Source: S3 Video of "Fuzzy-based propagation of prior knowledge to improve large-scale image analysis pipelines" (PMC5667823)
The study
The authors develop image-analysis software that carries an estimate of uncertainty from one processing step to the next (finding nuclei, segmenting, combining views, tracking). They test it on simulated embryos and apply it to light-sheet recordings of zebrafish embryos.

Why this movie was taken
It shows the pipeline's tracking output on a real embryo. It is a computer rendering, not raw fluorescence: the objects drawn are detected, fluorescently labelled nuclei and their tracks, fused from opposite camera views and linked by nearest-neighbour tracking. Colour is local object density in arbitrary units (blue low, through green, to red high). There is one panel, with axes in microns (about -400 to 400). Y is the anteroposterior axis, animal pole at the top; the caption puts dorsal to the right along X. The viewpoint differs between the first and last frames (X points right, then left), so follow the small axis triad. The recording covers about 3-10 hours post fertilization; no clock is printed and the frame interval is not given. The fish line is not stated and no treatment is described.

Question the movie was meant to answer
How do the positions, movements and local density of the tracked nuclei change over this period?

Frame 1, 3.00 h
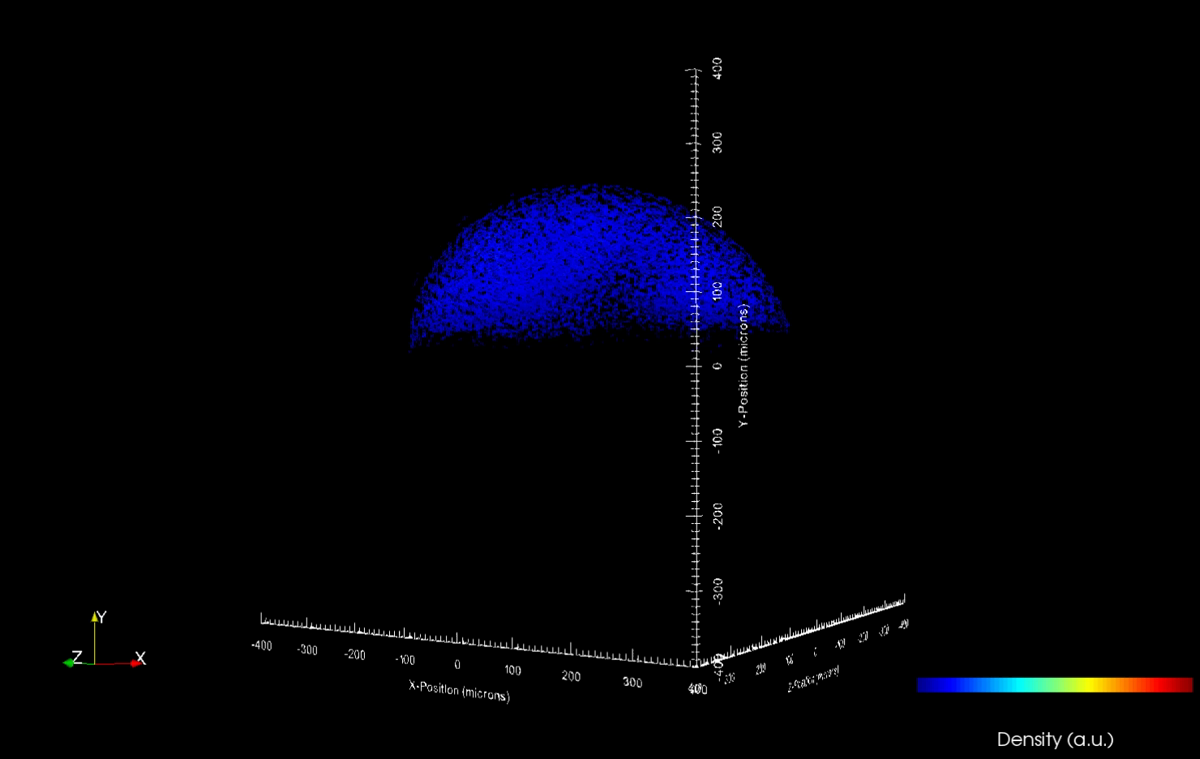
A zebrafish embryo at this stage is a blastoderm of cells sitting on one large, uncleaved yolk cell. From other work, the blastoderm has a thin epithelial cover (the enveloping layer) over loosely packed deep cells, and beneath it lies the yolk syncytial layer, whose nuclei share the yolk's cytoplasm. After zygotic transcription begins, around 3 h, cell cycles lengthen and cells become motile. Epiboly then spreads the blastoderm toward the vegetal pole, pulled partly by yolk microtubules and an actomyosin ring. Gastrulation follows: mesendoderm internalises at the margin, and convergence and extension gather cells dorsally into a body axis. Tracking nuclei tests where cells go and where they crowd; it does not identify layers or fates.

Here the nuclei still form an animal cap about 260 µm deep, with a fairly level margin some 70–85 µm above the embryo's mid-height (the scale bar stands in front of the embryo and under-reads it), and the vegetal region, presumably yolk, contains no detected nuclei. Local density is low throughout the cap, with no crowded margin or dorsal concentration, so no axis is evident. The sparser patch near the margin could reflect weaker detection or rendering depth. The thousands of objects and the broad cap suggest a late blastula, perhaps nearing early epiboly and older than the nominal 3 h.

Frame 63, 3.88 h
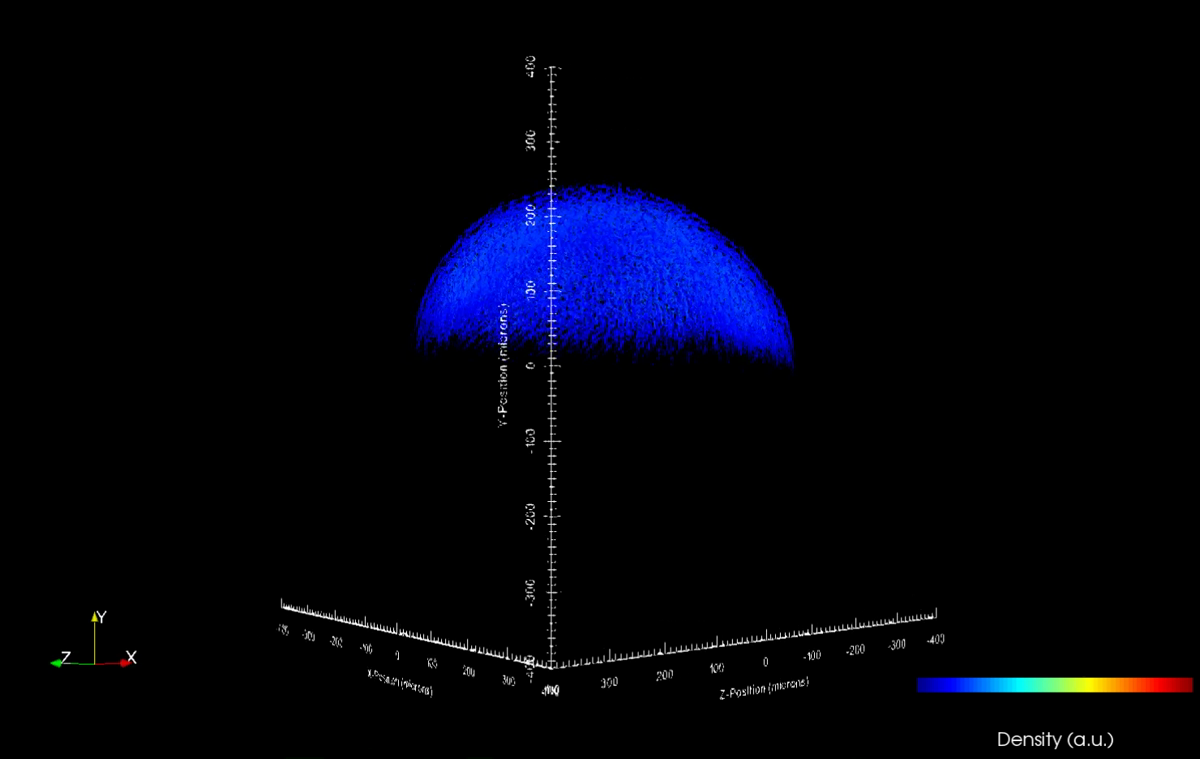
The blastoderm is beginning to spread over the yolk and is probably gaining nuclei. Local density rises only slightly, but it does so even as the covered area grows, so new nuclei are probably being added by division, which cannot be resolved here. The sparse patch is not evidence of this. Most of the texture inside it moves with the far side of the embryo as the view turns, so the near blastoderm has few detected nuclei there and the opposite wall shows through.

The margin is nearly stationary at first, then descends, mainly after about 3.6 h, from roughly 70–85 µm to 30–60 µm above mid-height, while the animal pole stays level. Streaks aligned along the animal–vegetal axis near the margin suggest coherent vegetalward movement, as expected at epiboly onset. In other zebrafish work, expansion of the enveloping layer triggers this early spreading and induces deep cells to intercalate radially, thinning the blastoderm as the yolk domes upward (PMC5364273); none of these is directly visible here. This supports the earlier suspicion that the embryo is older than its nominal time. Density shows no distinct marginal ring or dorsal concentration, so gastrulation is not yet evident.

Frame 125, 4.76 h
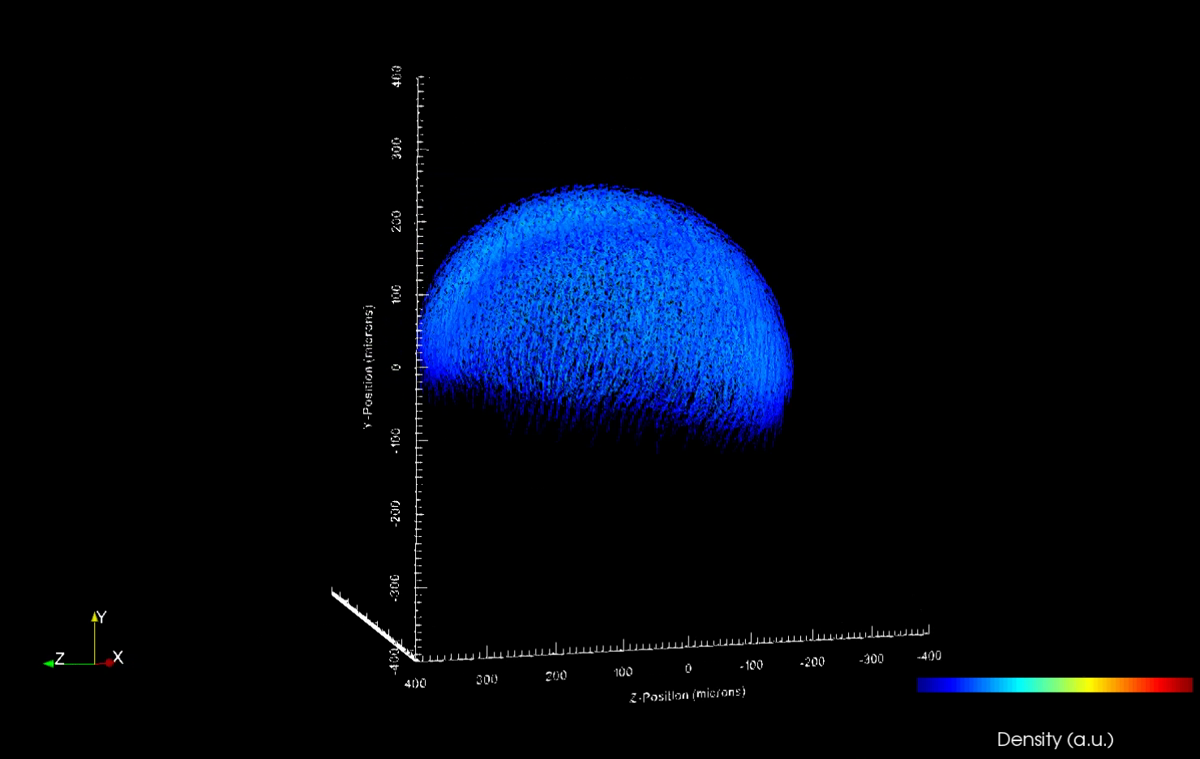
The blastoderm is now in sustained epiboly. Its margin descends steadily, at roughly 2 µm/min on the faster side, from 30–60 µm above mid-height to about 25 µm below it on one side and 100 µm below on the other. The animal pole stays near 340 µm, so the cap spreads over the yolk instead of shifting as a whole. Vegetalward tracks lengthen near the margin, fitting coherent movement. The cap's flank now begins to curve inward and the leading edge has passed the equator on both sides, about 50–60% epiboly and ahead of standard timing.

Density rises modestly even as the covered area grows, so division is probably still adding nuclei. In other zebrafish studies, radial intercalation and pulling by the yolk syncytial layer drive this spreading; neither is resolved here.

The margin's tilt grows, and it remains when the turning of the view is removed, with the faster side near the nominal dorsal direction and the slower side lateral. Uneven spreading or an obliquely mounted embryo could produce it. No dense marginal ring or dorsal concentration appears, so internalisation and convergence are not yet evident.

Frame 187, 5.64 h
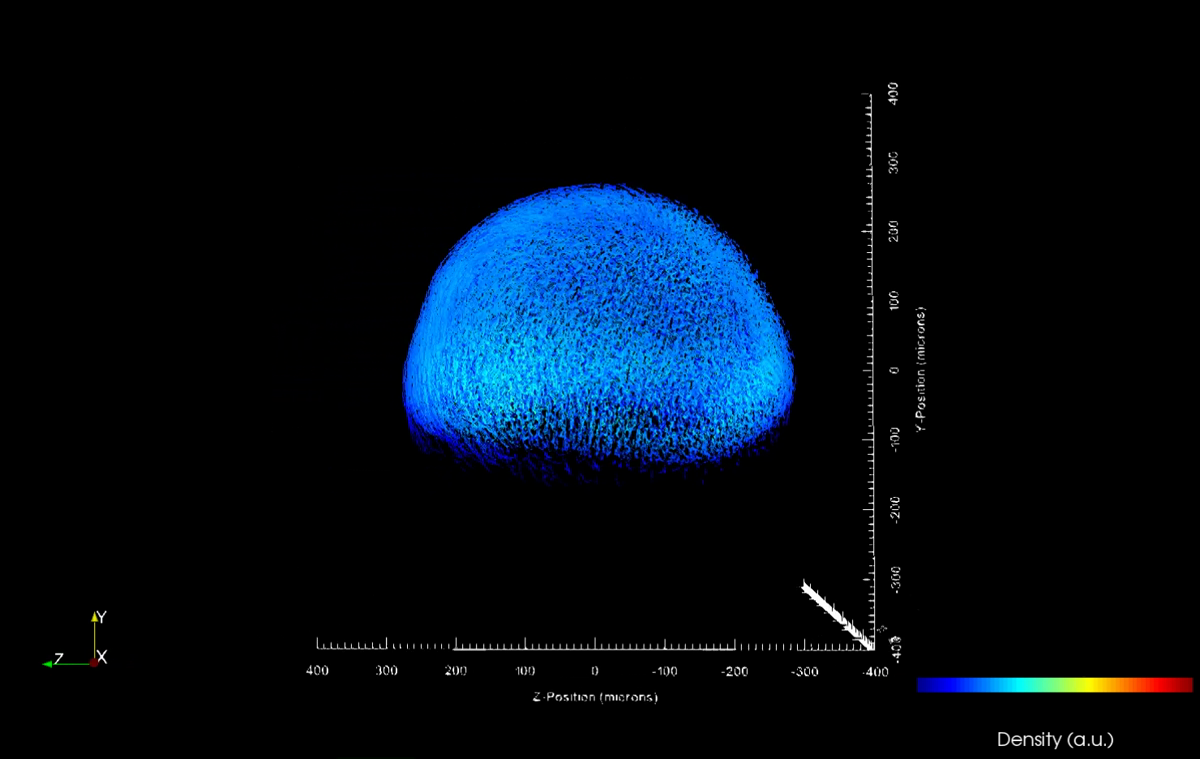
The blastoderm is probably passing from simple spreading into early gastrulation. Its lagging side advances from about 25 to 120 µm below mid-height, while the leading side slows after about 5.3 h near −115 to −120 µm, so the margin levels. The levelling holds at fixed positions around the embryo, which favours uneven spreading over a fixed mounting tilt, although a slight roll of the embryo could add to it. Tracks near the margin also become shorter and less uniformly vegetalward. In other zebrafish embryos, epiboly pauses around 50% as the germ ring forms; here the slowing comes with the leading nuclei nearer 65%.

From about 5.3 h, density rises most in a broad zone above the margin, strongest on two flanks. Mesendoderm rolling under and heading animalward would crowd nuclei there, but a second layer is not resolved, and division could contribute. With X pointing at the viewer, both flanks lie on the dorsal-facing half, one of them within about 30° of nominal dorsal, so this one could be the future shield, although no compact shield is outlined.

Sparse nuclei lie vegetal to the main edge; they may belong to the enveloping or yolk syncytial layer, which normally leads the deep cells.

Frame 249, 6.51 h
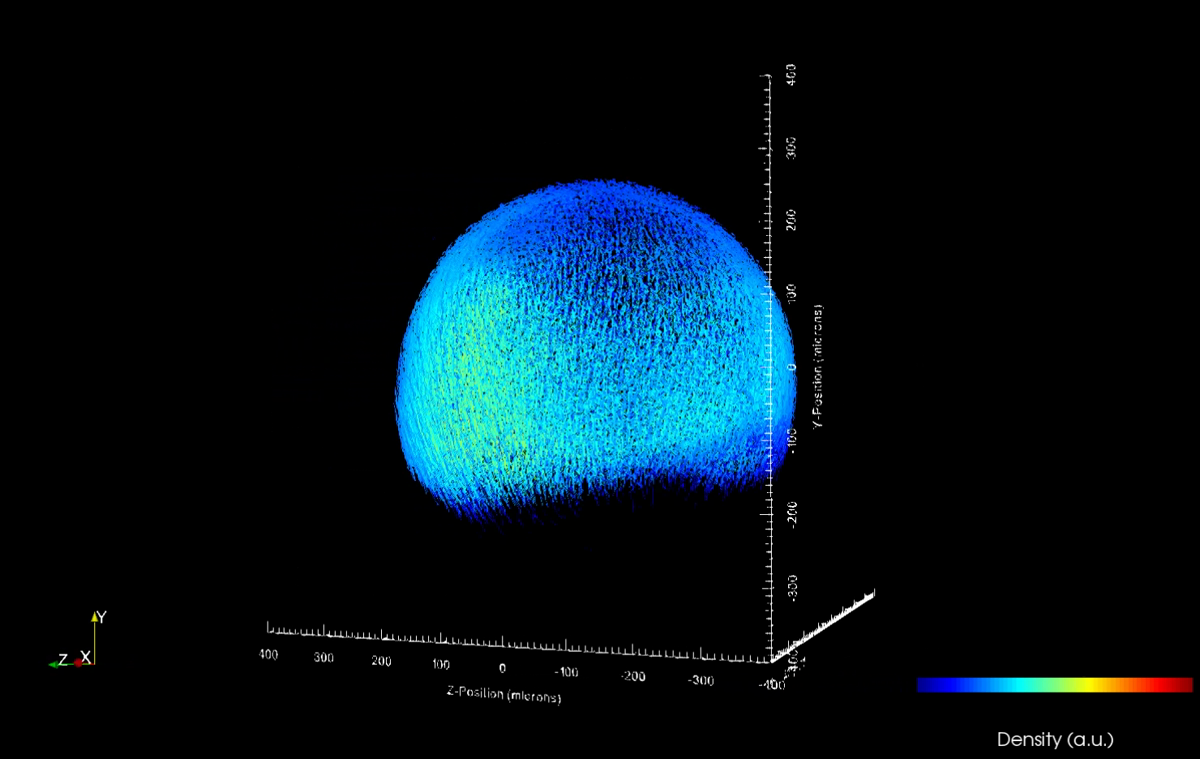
The embryo is now in gastrulation, with epiboly resuming and nuclei gathering on one side. The margin slows near −115 to −145 µm until about 6.0 h, then descends to about −200 to −240 µm below the crowded flank and −150 to −180 µm elsewhere, roughly 75–80% and 65–75% epiboly. Tracks lengthen again along the animal–vegetal axis, supporting the earlier reading of a pause.

One flank outpaces the other from about 5.9 h, and its dense zone extends animalward into a broad band reaching about 130 µm above mid-height, while the animal pole becomes sparser. This fits dorsal convergence together with internalised mesendoderm moving animalward beneath the epiblast, though neither layers nor net cell flow are resolved. Division could add nuclei; the thinning pole probably reflects spreading.

Because X now points toward the viewer and slightly toward this flank, the band's peak lies within about 20° of the nominal dorsal direction. It is probably the shield region, although no compact shield is outlined.

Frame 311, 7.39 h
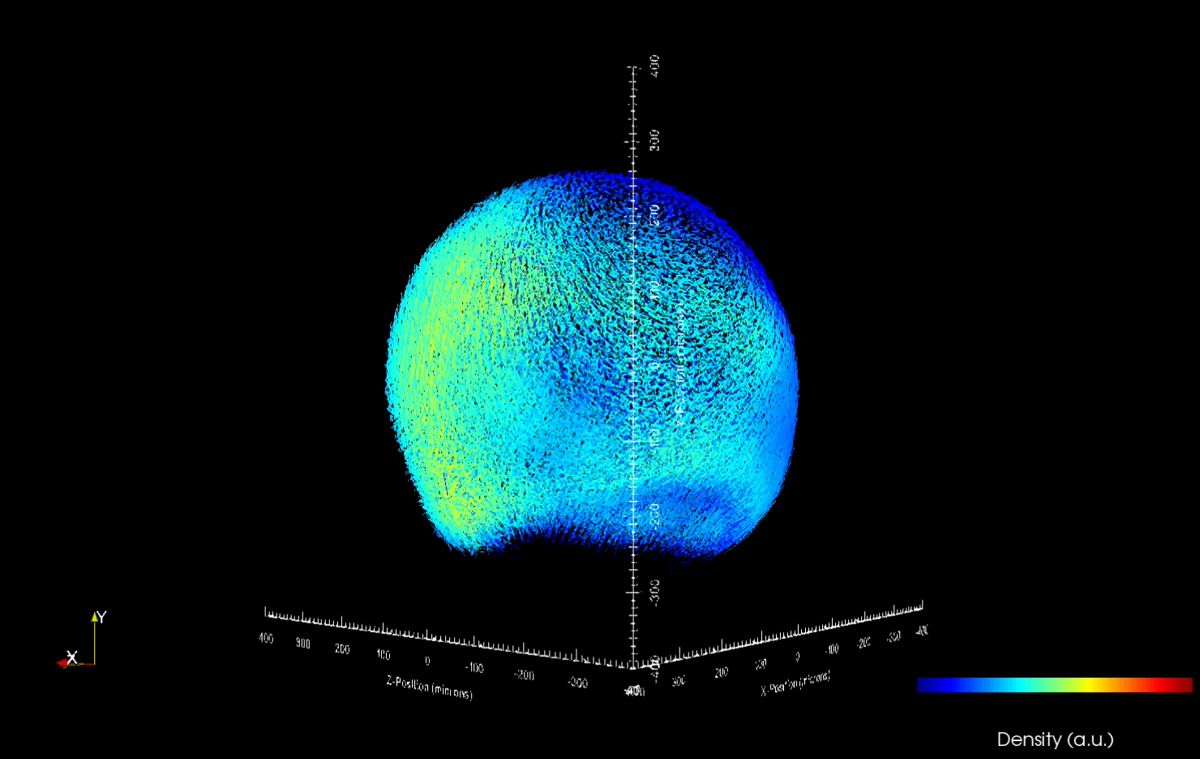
The embryo is in mid-gastrulation, drawing nuclei into a dorsal band while epiboly continues. The dense band lengthens animalward from roughly 130 to 300 µm above mid-height and gains its highest density near the margin. Its front climbs at about 4–5 µm/min, but part of this may be rising density instead of cell travel. The band's peak stays at the nominal dorsal position while the view turns, so its dorsal identity is better supported, and it is probably the forming axis.

The lateral blastoderm, now facing us, keeps a sparser patch that dips slightly while density rises on both sides of it; this is not just new territory turning into view. From about 7.1 h, tracks above that patch run obliquely and curve instead of following the animal–vegetal axis. Dorsal convergence of lateral cells, with mesendoderm migrating animalward, would explain both changes, but the streaks alone show neither direction nor layer.

The lateral-to-ventrolateral margin, which had lagged, descends from about −90 to −270 µm and catches the dorsal margin, giving about 85–90% epiboly, ahead of standard timing. A low-density marginal patch also becomes visible on this lateral side; it may be thin tissue or less complete detection.

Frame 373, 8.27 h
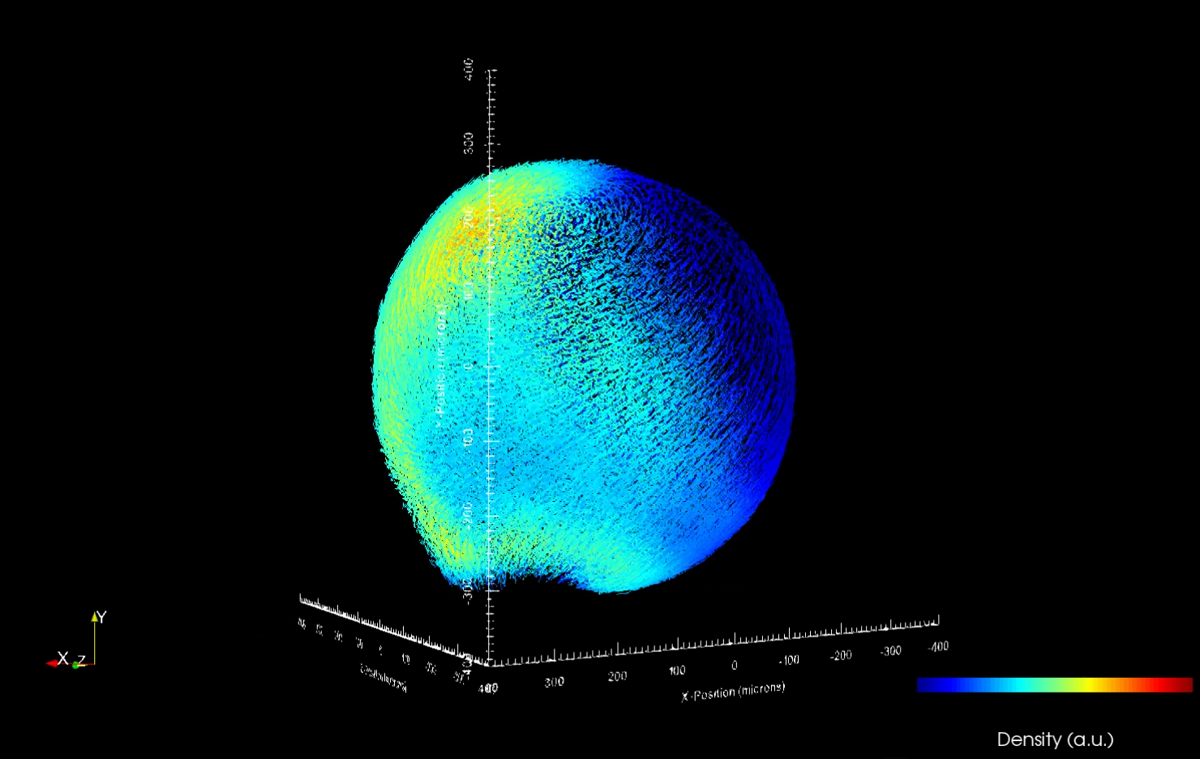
The embryo is in late gastrulation, closing its blastoderm over the yolk while nuclei gather along the dorsal side. The margins descend to about −365 µm at their lowest and the vegetal opening narrows, giving roughly 90–95% epiboly, still ahead of standard timing. In other zebrafish work, the yolk's actomyosin ring helps draw this opening shut.

The dorsal band reaches the animal pole region by about 7.8 h, and its peak density shifts from near the margin to its anterior end, around 230 µm above mid-height, between about 7.6 and 7.9 h. The anterior end thickens while the marginal density holds, so this is a gain in front and not simply a transfer. It is probably the head region, where the anterior neural plate overlies forward-migrating mesendoderm; layers are unresolved.

The edge of the sparse ventral territory retreats dorsalward by roughly 20° of circumference, nearly 3 µm/min, even with the turning view removed. The lateral patch fills in as tissue nearer the ventral side thins. Together with the oblique tracks this is good evidence for dorsal convergence, though individual cell paths are not read. The low-density marginal patch fades by about 8.1 h, so a lasting tissue gap is unlikely.

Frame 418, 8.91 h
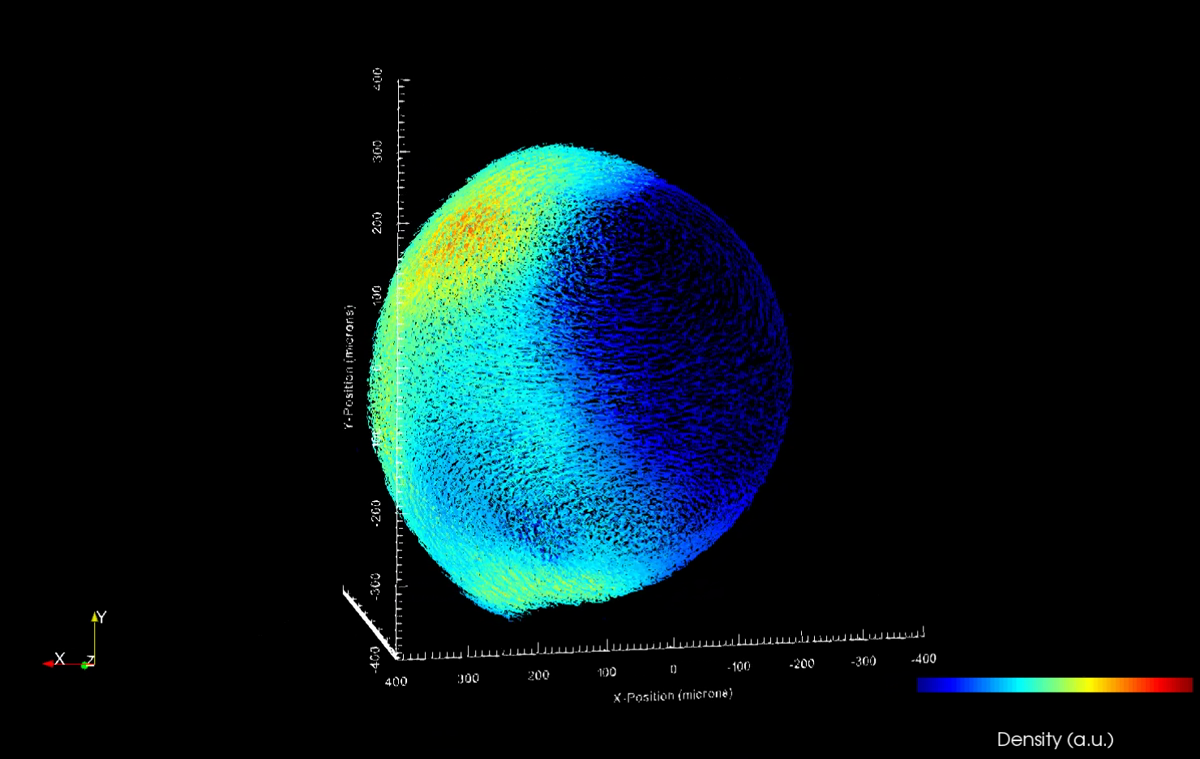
The embryo is completing epiboly, entering the tailbud stage and lengthening its axis. The vegetal opening shrinks to a shallow notch by about 8.6 h and is essentially gone from view by 8.9 h. Nuclei there form a dense cap with a blunt projection near −400 µm on the dorsal side, probably the forming tailbud. The head end and vegetal end both move outward, and the embryo lengthens by about 60 µm, from roughly 750 to 815 µm, while its width hardly changes. Standard timing puts closure at about 10 h, so the embryo still runs ahead.

Ventral and lateral tracks turn from oblique to mostly circumferential, and the boundary between sparse ventral and denser dorsolateral tissue sharpens and moves a further 110 µm or so toward the axis, beyond what the turning view adds. This strengthens the case for dorsal convergence replacing vegetalward spreading. The anterior dense region persists near 230 µm, consistent with the head.

From about 8.7 h, a sparse patch opens near −235 µm, with short tracks inside and curved ones around it. It slides across the near-side nuclei instead of turning with them, so it is probably a thin place where the far wall shows through, and local divergence of cells remains only a guess.

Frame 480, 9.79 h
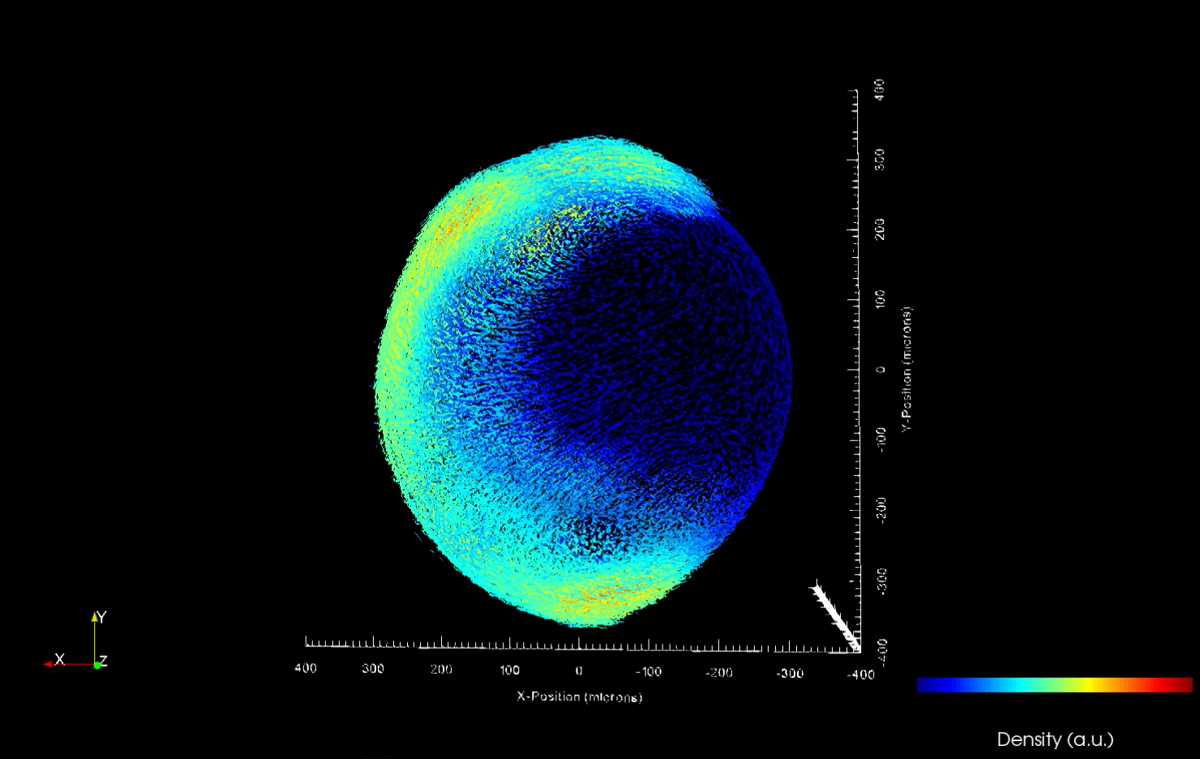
The embryo has finished epiboly and is passing through the tailbud stage, probably toward early somitogenesis, as its axis lengthens more slowly. The vegetal notch disappears by about 9.35 h, leaving a rounded cap whose density climbs until about 9.7 h, consistent with tailbud cells compacting after blastoderm closure. The head end extends about 15 µm and the tailbud about 20 µm while the trunk narrows by about 10 µm, so the outline becomes slightly more oval. In other zebrafish work, mediolateral intercalation drives this extension.

Lateral tissue beside the trunk thins, especially from about 9.5 h, enough for far-side nuclei to show through it, while density nearer the axis still rises. This fits continued convergence, but the turning view also foreshortens the axis. A second, speckled dense patch appears about 250 µm above mid-height. Its nuclei move with the near side as the view turns, so it is probably the lateral edge of the head seen beneath sparse superficial nuclei.

The sparse patch beside the tailbud persists and becomes more compact, but it keeps sliding against the near-side nuclei, at the pace of the far wall. It is therefore better read as a place thin enough to see through than as proof of local cell divergence. No somites are resolved.

